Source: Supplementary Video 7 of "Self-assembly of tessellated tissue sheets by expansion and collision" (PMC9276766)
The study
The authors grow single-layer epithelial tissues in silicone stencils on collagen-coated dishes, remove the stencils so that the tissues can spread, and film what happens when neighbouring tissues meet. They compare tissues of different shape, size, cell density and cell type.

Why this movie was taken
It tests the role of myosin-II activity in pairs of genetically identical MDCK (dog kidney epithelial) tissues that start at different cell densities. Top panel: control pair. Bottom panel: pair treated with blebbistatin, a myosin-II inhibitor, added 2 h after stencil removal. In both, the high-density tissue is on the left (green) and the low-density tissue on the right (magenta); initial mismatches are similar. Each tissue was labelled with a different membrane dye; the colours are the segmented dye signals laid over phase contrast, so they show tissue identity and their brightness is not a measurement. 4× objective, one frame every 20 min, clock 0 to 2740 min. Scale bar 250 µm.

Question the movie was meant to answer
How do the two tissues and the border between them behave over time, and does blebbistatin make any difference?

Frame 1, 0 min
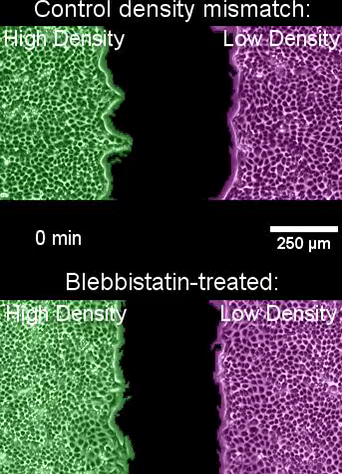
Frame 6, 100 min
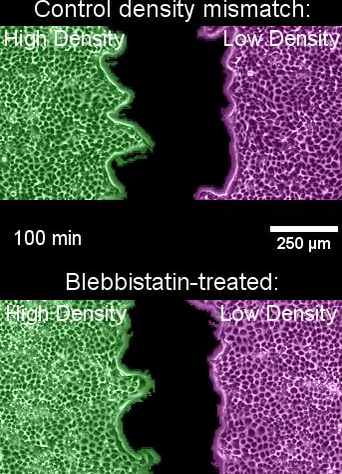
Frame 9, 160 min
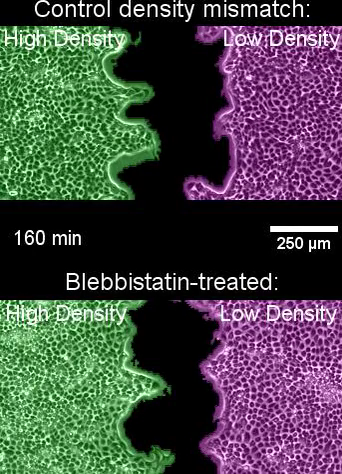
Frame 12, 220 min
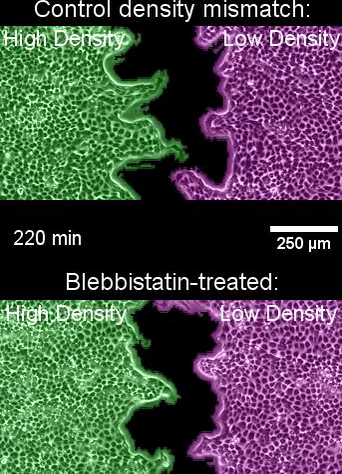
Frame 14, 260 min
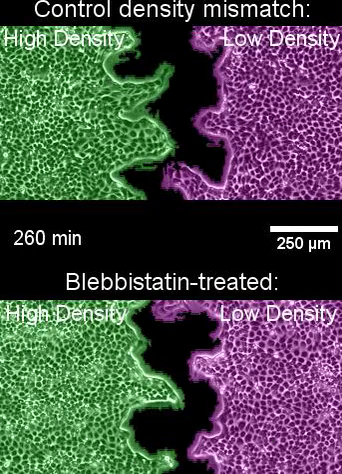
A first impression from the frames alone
Treated dense cells start faster than control cells, then lose motion many hours before them. Frames, using speeds from the notes: treated dense cells drift toward the gap at about 6 µm/h in the first hour and over 20 µm/h near 160 min, against 7-9 µm/h in the control. They fall to about 8 µm/h by 440 min and about 4 µm/h by 940-1300 min, while control cells still move at 11-13 µm/h. The order reverses. Inference: partial loss of contractility may free cells from junctional and cable restraint while a free edge exists, but remove the force transmission needed once the sheets are confluent. Slow toxicity, delayed drug action or ordinary variation between samples could give the same curve.

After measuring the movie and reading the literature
Myosin-inhibited cell sheets stall hours early
In the one filmed pair given a myosin-II inhibitor, both cell sheets were slower than all 14 untreated sheets from about 8 hours onward to about 23 hours, and they began slowing before the gap had closed; an early surge in the dense sheet is real but is an early peak of ordinary size for the pair as a whole.

One treated pair is on film. No vehicle control, washout, viability or nuclear count is available, so the cause of what follows is untested.

The first reader saw the treated dense sheet start faster than its control and stall hours sooner. The stall stands. Both treated sheets, dense and sparse, are slower than 14 of 14 untreated sheets at every sampled time from 480 to 1400 min, and again when each pair is aligned to the moment its own gap sealed. A longer time lag gives the same speeds. At equal cell spacing near 960-1200 min the treated readings are 4.4-5.0 µm/h and all 23 untreated readings 7.9-16.1, though the ranges touch at tighter spacing and the spacing measure suffers from haze.

The slowing begins before contact is complete. At a mean gap of 25-60 µm both treated sheets are already below 14 of 14; at 60-100 µm the dense one is below 13. The zone nearest the edge slows as well. 'Fast while free, stalled once confluent' is therefore not what happened. A fall in drift before contact is not itself unique, and closing rate alone does not separate treated from untreated near contact.

The fast start is less than it seemed. In the first hour dense sheets drift alike, and treated cells have the lower total speed. A surge to 22 µm/h follows, in the interior; the edge leads for one hour and then trails. Subtracting the drifts of the two sheets, the treated pair's peak is second of eight pairs, and the control beside it is the slowest. Ramp, overshoot and an inward speed wave are known for untreated MDCK (PMC7498264). Two counts go against calling it ordinary: none of seven untreated pairs closes as fast so early, and only one untreated left sheet matches the interior drift. A smaller starting gap, the medium change or the drug could each advance the peak.

I conclude that partial myosin-II inhibition probably lowered motility in both sheets (0.6), and that the early surge is as likely as not ordinary (0.5).

The paper reports smaller boundary displacement; Supplementary Fig. 6 shows the boundary arresting early. It shows no treated velocities, and Methods state that migration speeds matched controls, without saying when. Slower MDCK movement in blebbistatin is published (PMC4831833). What is added is modest: in this pair, general loss of motility, starting before contact, could contribute to the reduced boundary displacement.

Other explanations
- First reader's account (restraint freed while an edge is free; force transmission lost once confluent): 0.12. Against: dense-sheet drift falls from about 180 min and both sheets are below nearly all untreated sheets while the gap is still open; the 0-150 µm edge zone itself falls from 32 to 16 µm/h by 400-480 min. A drug-induced release remains possible for the surge alone.
- Drug or medium-change pulse for the surge: 0.25. For: the treated pair is the earliest of 8 to peak, and both sheets speed up. Against: drug at 2 h, imaging from about 30 min after removal, so near clock 90 min if clock 0 is first imaging; u already rises by 60-80 min. Clock origin is not stated. No brightness or sharpness jump.
- A later effective start for the treated pair: smallest initial gap of the 8 (330 v 404-486 µm), so its clock may lead. Would explain the early surge; 0.3. It does not explain the stall, which survives alignment by sealing.
- Crowding: contributory 0.3. For: treated dense proxy is highest of the 14+2 at start (279) and rises sooner. Against: 23 of 23 untreated readings faster at proxy 270-290.
- Slow toxicity: 0.15. Authors avoided excitation below 500 nm. Rounded, dome-like bright features appear in a continuous sheet late, which fits living, transporting cells; not a viability test.
- Poor matrix: authors state that matrix rip-off on stencil removal slows tissues. Treated edge speed is not low early (22-38 µm/h), so unlikely: 0.07.
- Ordinary variation for the stall: 0.12; outside 14 of 14 but sheets in a pair are not independent.
- Stage drift: 0.03; the treated sheets move oppositely (+22, -7).
(Overlapping, need not sum to 1.)

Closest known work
Nearest: PMC4831833 (passages read): MDCK freed from stencils in 50 µM blebbistatin; lower velocities and vorticities, border speed dramatically decreased. Same: cell type, drug, release assay, direction. Differs: small isolated clusters, twice the dose, no collision. Left as new: both sheets of a colliding pair slow before sealing, and earlier than untreated sheets at equal time after sealing (one pair).
- PMC7498264 (passages read): untreated MDCK; edge speed ramps over 8 h, overshoots by almost 30%, and a speed wave runs inward at about 90 µm/h. Same: shape of the early surge. Differs: no drug, slower ramp.
- PMC5990758 (passages read): MDCK velocity falls with density to an arrest density; CK666 lowers velocity. Differs: lamellipodia inhibitor, not blebbistatin.
- PMC13404738 (passages read): states that Rho-kinase inhibition slows MDCK gap closure but hastened it in its MEC1 cells. Differs: upstream inhibitor.
- PMC3053312 (opened): no match for the inhibitor terms.

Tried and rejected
- Dark-blob cell counts: compress true ratios (nominal 2.5 reads 1.69) and fall falsely in late treated frames; not used.
- Spectral spacing proxy: haze bias (sharpness 0.35 treated v 0.42 control); unusable in treated sheets after about 1600 min.
- Raw drift in Video 5 as proof of untreated early surges: withdrawn. Only 2 of 12 sheets exceed 20 µm/h before 180 min (21.0, 25.9) and both are in panels where the sheets share a drift.
- Closing drift as evidence of a pre-contact stall: weak. At 60-100 µm treated is 10.2 but Video 5 width is 10.1 and the Video 7 control 11.8; at 25-60 µm width falls to 1.7 v treated 5.6. In that width pair both sheets still move at 19-24 µm/h, so sheet speed was used instead.
- Pre-contact fall in drift is not unique: Video 5 control right falls from 25.9 to 11.8 before sealing.
- Sub-pixel bias: rejected.
- A check returned nothing; rerun as 20.
- Searches (17-19, 23, 24, 26-29, 31) found no paper reporting a surge-then-stall under blebbistatin. PMC3483134 not open; PMC6137077 no match.

